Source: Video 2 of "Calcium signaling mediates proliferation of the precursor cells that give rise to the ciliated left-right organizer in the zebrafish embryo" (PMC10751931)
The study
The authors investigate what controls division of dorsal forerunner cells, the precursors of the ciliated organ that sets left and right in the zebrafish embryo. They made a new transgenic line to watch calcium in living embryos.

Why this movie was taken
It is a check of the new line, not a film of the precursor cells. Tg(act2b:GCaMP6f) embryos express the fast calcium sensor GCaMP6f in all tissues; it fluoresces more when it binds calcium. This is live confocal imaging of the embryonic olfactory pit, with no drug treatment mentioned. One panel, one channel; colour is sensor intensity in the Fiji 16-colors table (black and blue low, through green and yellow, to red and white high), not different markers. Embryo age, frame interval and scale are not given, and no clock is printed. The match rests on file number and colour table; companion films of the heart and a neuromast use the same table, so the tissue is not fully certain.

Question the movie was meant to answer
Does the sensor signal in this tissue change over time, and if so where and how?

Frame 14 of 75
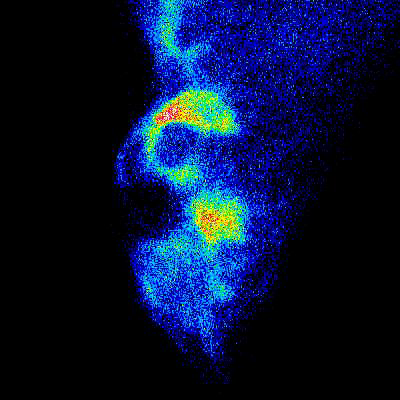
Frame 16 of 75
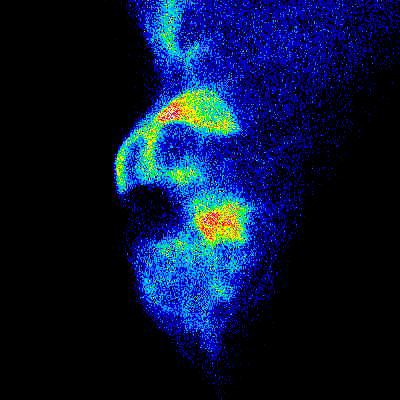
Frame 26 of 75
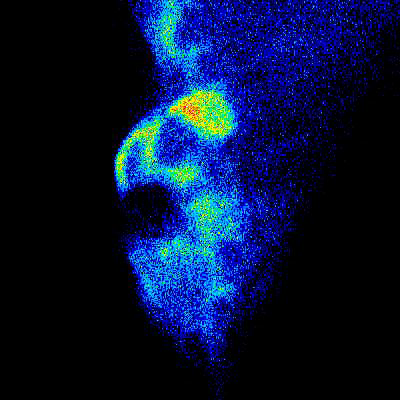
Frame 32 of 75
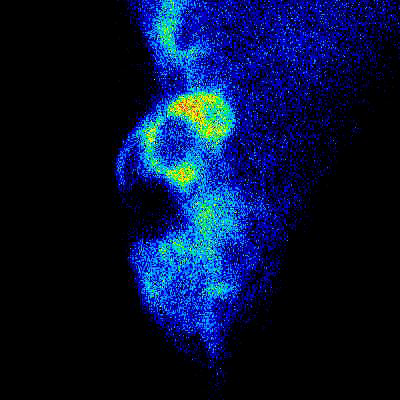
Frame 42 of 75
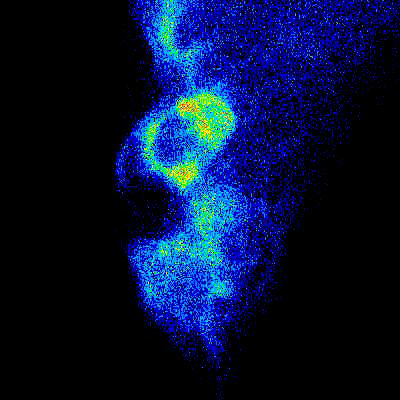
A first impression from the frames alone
A tiny margin site flashes shortly before every activation on the opposite, wall side. Seen: the focus flashes at about frames 11-12, 21-22, 50-51 and 63-64. Sheet or limb activity begins at about 16, 23, 53 and 65. The compact patch fires at 13 and the deep strand at 50, also close to flashes. All four wall-side onsets fall one to five frames after a flash, although such windows cover only about a quarter of the film. The test is post hoc, pools sheet and limb, and rests on four events with variable delays. Inference: the focus could be a trigger cell, possibly acting through gap junctions, released ATP or mechanical pull on the pit rim. It could equally be the most sensitive responder to a shared stimulus such as water movement or a twitch. No wave is seen crossing between the sites.

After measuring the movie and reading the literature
A tiny flashing spot precedes neighbouring tissue flashes
In one film of calcium in what is captioned as a zebrafish embryo's nose pit, a small spot flashes four times and four of four counted flashes across the gap follow within about two to five frames, but so few events in one fish cannot show more than coincidence.

What cannot be tested comes first: there is one embryo, one film of this tissue, no clock or scale, and nothing was perturbed. Cause and repeatability are therefore open.

The nose pit of a fish embryo is lined with sensory and supporting cells and edged with skin. In this film, captioned as that pit, patches brighten and fade as calcium rises. A first reader noticed a tiny spot on the margin that seemed to flash before tissue across the gap.

The spot is real. After false colour is turned back to approximate intensity, a focus about ten pixels wide brightens at frames 11, 21, 50 and 63 on nearly the same pixels, while its surrounding ring stays flat. A fifth rise begins on the last frame. That the spot is one cell is my inference.

The order holds for what was counted: four of four wall onsets, sheet at 16, 23 and 53 and limb at 65, follow by about two to five frames. Yet keeping two flashes in each active spell gives p=0.04 for the four and 0.13 for the sheet alone, before allowing for choices made by eye. Including weak rises, 8 of 12 onsets anywhere follow a flash, and 3 of 12 precede one by up to five frames. One onset per site gives 4 of 5, no better than chance in the strict test. The strand starts in the same frame as the spot at 50, and a second small spot flashes after or with the sheet. Difference images show no front crossing.

I considered a shared stimulus. Video3, a neuromast, shows skin-like cells brightening at different delays after one movement. But here a better motion test, with a working control, found no clear twitch at the flashes, although the lower tissue moved marginally at 49-50. Nor are the onsets significantly clustered; weak rises interrupt the quiet middle. I therefore lowered this reading.

The paper says only 'flashes in the olfactory pit'; I found no trace or order, and neither figure I opened shows this experiment. Initiator cells in fly wing discs are the nearest idea. I put coincidence at 0.45, shared drive 0.32, trigger 0.15, artefact 0.03, other 0.05. Longer films of several embryos, comparing delays with shuffles within active spells, then ablation of the spot, would decide.

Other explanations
(1) Shared drive (slow modulation, water or movement) with the small site usually responding early: about 0.32. For: 7 of 8 strong onsets lie 0-5 frames after a flash (circular p 0.013); strand simultaneous; in Video3, after one movement, several skin-like cells brighten at different delays. Against: onsets are not significantly clustered; the interval 30-48 is not silent, with weak rises at 37-39 and 48. An improved motion test, whose 1-px control recovered 1.00 and 0.93 px, found no jump in the top structure at any flash onset beyond its 95th percentile (1.27; values 0.36-0.88). The lower territory was at its 95th percentile at 49-50 (0.78, 0.76 against 0.77), so a sub-pixel movement there is not excluded; the largest jumps, at 66 and 55, come after the onsets. 
(2) Trigger by gap junction, secreted signal or pull: about 0.15. For: 4 of 4 order; coupling exists in other epithelia. Against: no front seen crossing in successive differences, strand simultaneous, lags vary threefold, limb not sheet on the fourth, and nothing was perturbed. 
(3) Artefact: about 0.03. Against: same few pixels four times, flat ring, distinct time course. About 0.05 is left for causes not considered.

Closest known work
All opened and searched by passage, not read in full. Nearest on the film: PMC10751931 (source), flashes in this pit, no site, trace or order found. Nearest in concept: PMC8601605, fly wing-disc 'initiator' and gap-junction-coupled 'standby' cells; same idea of a small site first, but contiguous tissue, modelling and perturbation. PMC6484507: mouse cochlea, non-sensory waves synchronise hair cells via ATP, opposite direction. PMC5856005: odour-evoked GCaMP in zebrafish olfactory neurons. PMC10564127: isolated and simultaneous transients in zebrafish ganglion glia, only the isolated kind Piezo1-dependent. PMC12416361 and PMC7952648: ionocytes and rod cells of the zebrafish olfactory organ, possible identities only. Left as new: the repeated small site and the 4-of-4 order in one film, unexplained.

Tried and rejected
Drift or noise as the focus: rejected. Twitch at flashes: first attempt failed, second was imprecise, pit-ring apparent displacement 1.78 and 1.66 at 21 and 63 against a 95th percentile of 1.79; third had a good control and found no clear jump. Two active spells with silence between: I first held this, but weak rises at 37-39 and 48 and non-significant clustering went against it, so shared drive was lowered from 0.55 to 0.32. Other predictors: patch/strand precede 2 of 4 and second focus 1 of 4 wall onsets; they fire less often, so this is not a fair contest.

